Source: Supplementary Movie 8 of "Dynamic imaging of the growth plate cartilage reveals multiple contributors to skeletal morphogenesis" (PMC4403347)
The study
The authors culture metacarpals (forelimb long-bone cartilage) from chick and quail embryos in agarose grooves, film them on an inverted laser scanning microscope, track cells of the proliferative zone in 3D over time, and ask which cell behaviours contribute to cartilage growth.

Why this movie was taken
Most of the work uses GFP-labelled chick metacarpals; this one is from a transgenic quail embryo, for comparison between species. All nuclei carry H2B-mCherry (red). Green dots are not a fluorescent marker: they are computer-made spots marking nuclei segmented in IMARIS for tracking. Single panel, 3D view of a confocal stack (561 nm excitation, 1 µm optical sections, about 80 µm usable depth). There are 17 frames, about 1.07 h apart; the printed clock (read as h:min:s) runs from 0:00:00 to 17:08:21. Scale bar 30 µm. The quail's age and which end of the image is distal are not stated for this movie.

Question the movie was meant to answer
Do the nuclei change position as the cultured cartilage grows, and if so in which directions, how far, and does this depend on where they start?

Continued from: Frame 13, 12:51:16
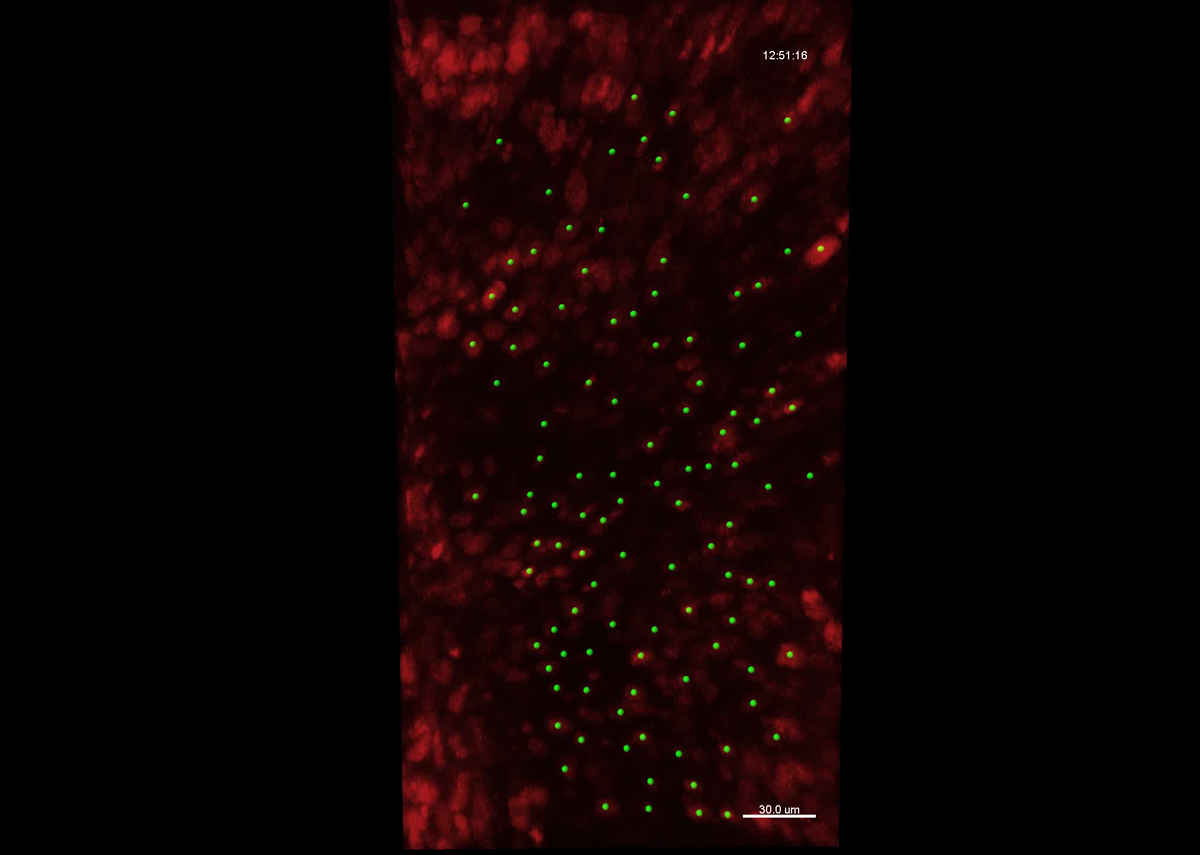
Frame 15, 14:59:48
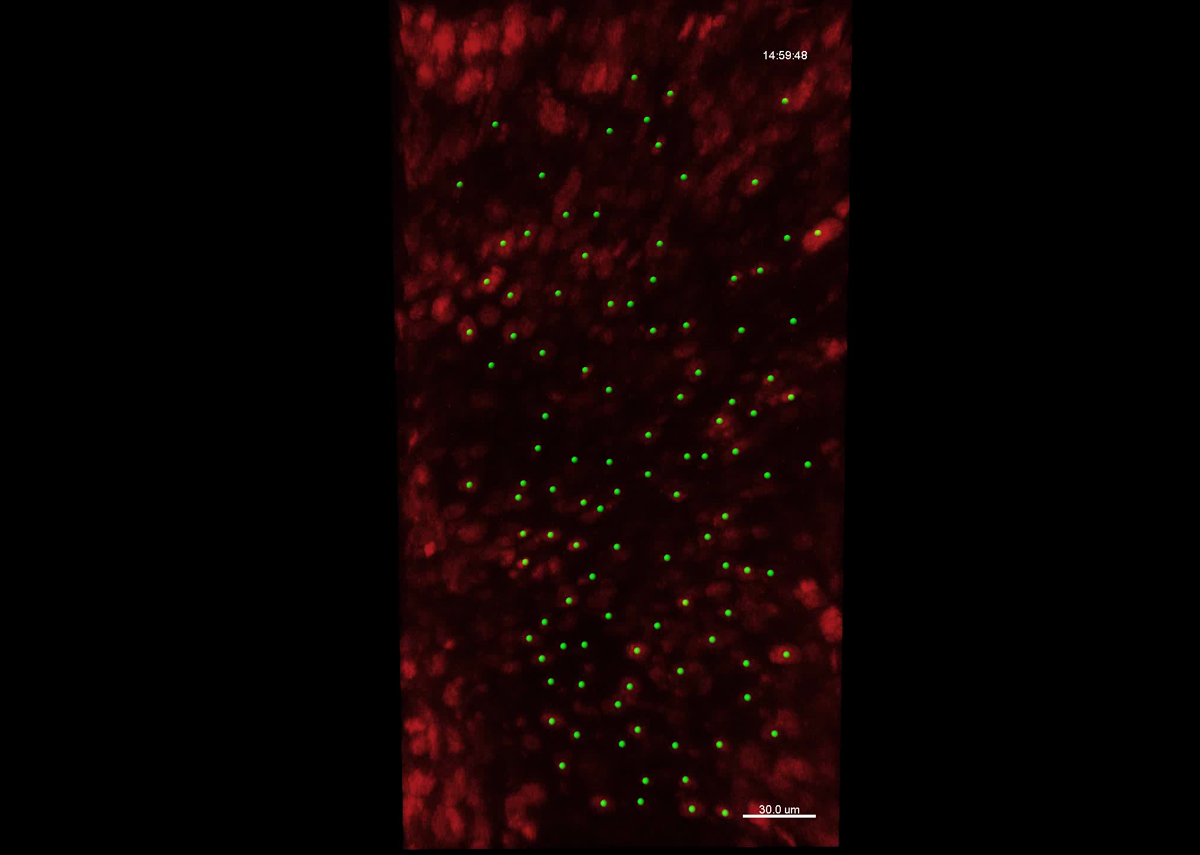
The cartilage core stretches along the bone axis more strongly than in any earlier interval. Chondrocyte nuclei near the crowded end advance about 6–9 µm, mid-core nuclei 4–6 µm and far-end nuclei only 1–3 µm, so the core lengthens by roughly 6–7 µm, about 2%, spread over both hours. Displacement again rises with distance along the core, as distributed matrix swelling or cell enlargement would produce. Width gains at most 1–2 µm, so growth remains mainly axial.

Untracked nuclei along both flanks show a similar gradient, about 7–8 µm high up and 3–4 µm or less lower down. The tissue edges are therefore probably lengthening with the core, although sliding or tilt could add to this.

Local changes stay small. The offset upper-core pair draws level again, so its offset was not a lasting step toward stacking. One nucleus near the flank, just below mid-core, moves about 5 µm sideways, mostly in the first hour, lining up axially with a neighbour. The daughters of the last interval's divisions stay close together and none has stacked into a column; no new division is visible.

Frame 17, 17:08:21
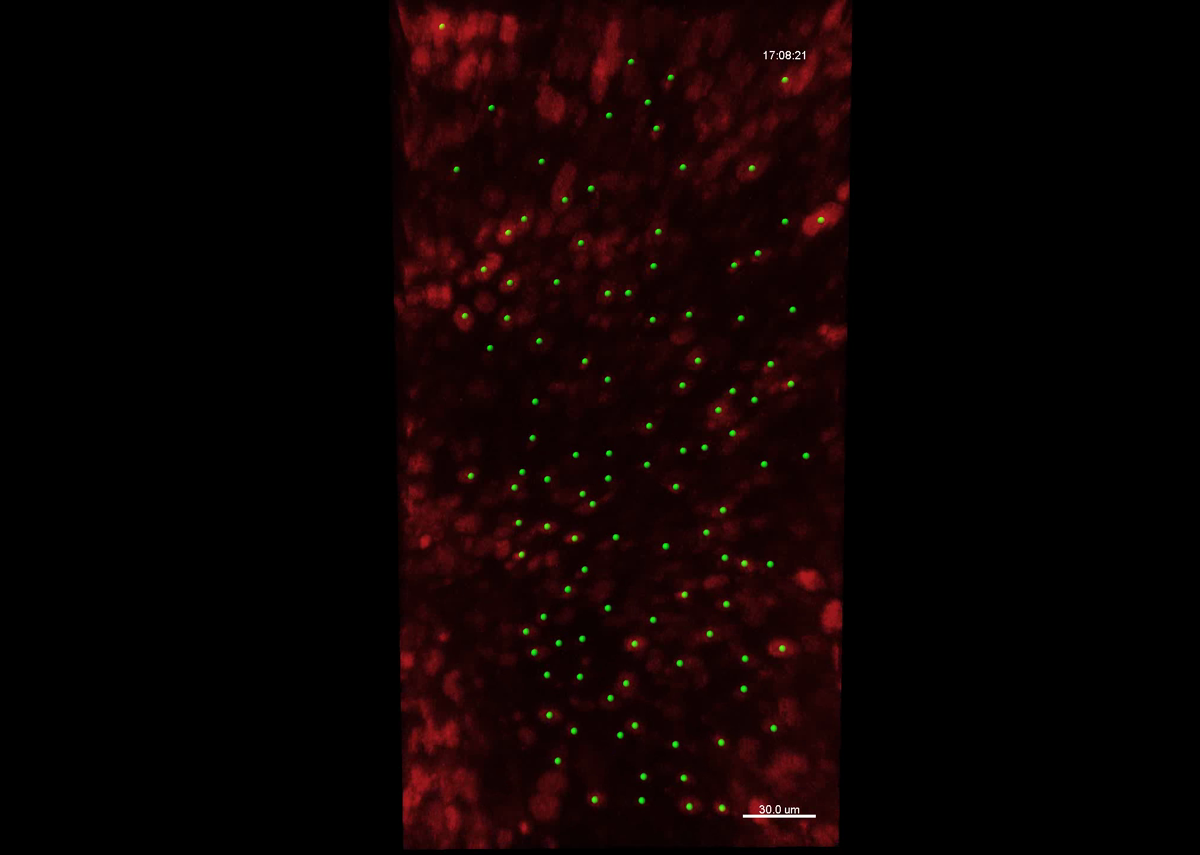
The cartilage core keeps stretching along the bone axis at nearly its previous pace. Chondrocyte nuclei near the crowded end mostly advance 6–7 µm, mid-core nuclei about 4 µm and far-end nuclei 1–2 µm, lengthening the core by another 5 µm, just under 2%. Width changes by no more than about 2 µm. Nuclei along both flanks follow the same gradient, about 6–7 µm high up and about 1 µm at the far end, so the edge tissue lengthens with the core.

A dim, untracked nucleus in the lower-middle core divides by 16:04, again leaving daughters side by side across the axis. In the last hour, one upper-core nucleus advances about 8 µm, well ahead of its former side-by-side partner, and a mid-core spot shifts 4–5 µm sideways, lining up axially with a neighbour. Both nuclei are dim, so mistracking is as likely as rearrangement.

Over 17 h the core lengthens by roughly 35 µm, about 13%, with neighbours mostly keeping their order. Position-dependent axial expansion, probably from matrix swelling or cell enlargement, fits better than widespread intercalation, although nuclei alone cannot separate those two. Divisions occur, but the few seen place daughters across the axis and are too sparse to explain the stretch by themselves.

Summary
Embryonic growth plate cartilage is built from chondrocytes held in a hydrated matrix they secrete, and here it stretches along the bone axis, carrying its cells apart. From 0:00 to 4:17 the chondrocyte nuclei move together toward the crowded end, probably the resting-zone side. Flank nuclei share this movement, so it is probably partly sliding of the rudiment. Stretching slows from about 1% per hour to almost nothing by 5:21, then recovers: by 8:34 and 10:42 nuclei near the two ends separate in opposite directions, which sliding alone cannot explain. Lengthening is strongest from 12:51 to 17:08, again about 1% per hour.

Comparing first and last frames, the tracked core lengthens by roughly 35 µm, about 13%. The upper core widens by about 5–8% and the middle by 3–4%, whereas the lower core does not widen. Neighbours mostly keep their order. Chondrocytes also divide: the paper's companion movie of dividing cells shows the same cartilage and marks eight divisions between 4:17 and 16:04, three of them in nuclei tracked here. Most daughters lie side by side across the axis. Matrix deposition and swelling or cell enlargement, with sideways restraint from perichondrium, probably explain most of the lengthening, but none was imaged directly. In cultured mouse ulna, matrix area in the proliferative zone grows while cell area rises less clearly (PMC6037772).

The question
The nuclei do change position, mainly along the bone axis. Between 0:00 and 17:08, nuclei starting near the crowded end move about 38–48 µm toward it, mid-core nuclei mostly about 20–25 µm, and far-end nuclei about 8–12 µm. Net sideways movement is mostly under 5 µm, reaching about 7–8 µm in a few nuclei. Displacement therefore depends strongly and fairly smoothly on axial starting position, which accounts for about 90% of its variation.

The movie answers this clearly for relative axial movement (compare 0:00 with 17:08; 8:34 and 12:51 show the progression). It answers only partly for absolute movement, because drift is mixed in, and not for depth, which this projection hides. It does not identify the cause.

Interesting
1. The core fans out: outer nuclei in its upper part separate sideways by about 4–12 µm, while lower-core width stays almost constant. Restraint may be weaker, or swelling more isotropic, near the crowded end. Moderately sure; tilt could contribute. Test with 3D strain maps and local perichondrium removal.

2. On one side of the upper core, two adjacent nuclei advance together about 11–13 µm further than their surroundings: the axial gap behind them grows from about 9 to 22 µm, mostly between 2:08 and 10:42, while the gap ahead shrinks from about 22 to 13 µm. Local matrix deposition behind them, or a small group slipping past its neighbours, could do this. Moderate confidence that it happens, low for the cause, since depth may mislead. Test with membrane and matrix labels and manual 3D tracking.

3. Seven of the eight divisions separate daughters within about 20° of the transverse direction, and most pairs remain side by side at 17:08; only the oblique pair born by 11:46 has turned substantially toward the bone axis. Chick sister cells can pivot into columns (PMC5634781), and few embryonic mouse sisters finish that turn (PMC11509684), so pivoting here may be slow or incomplete. Moderately sure of the orientation, less of the turning, because depth is hidden. Test with longer 3D imaging of sister pairs and a membrane label.

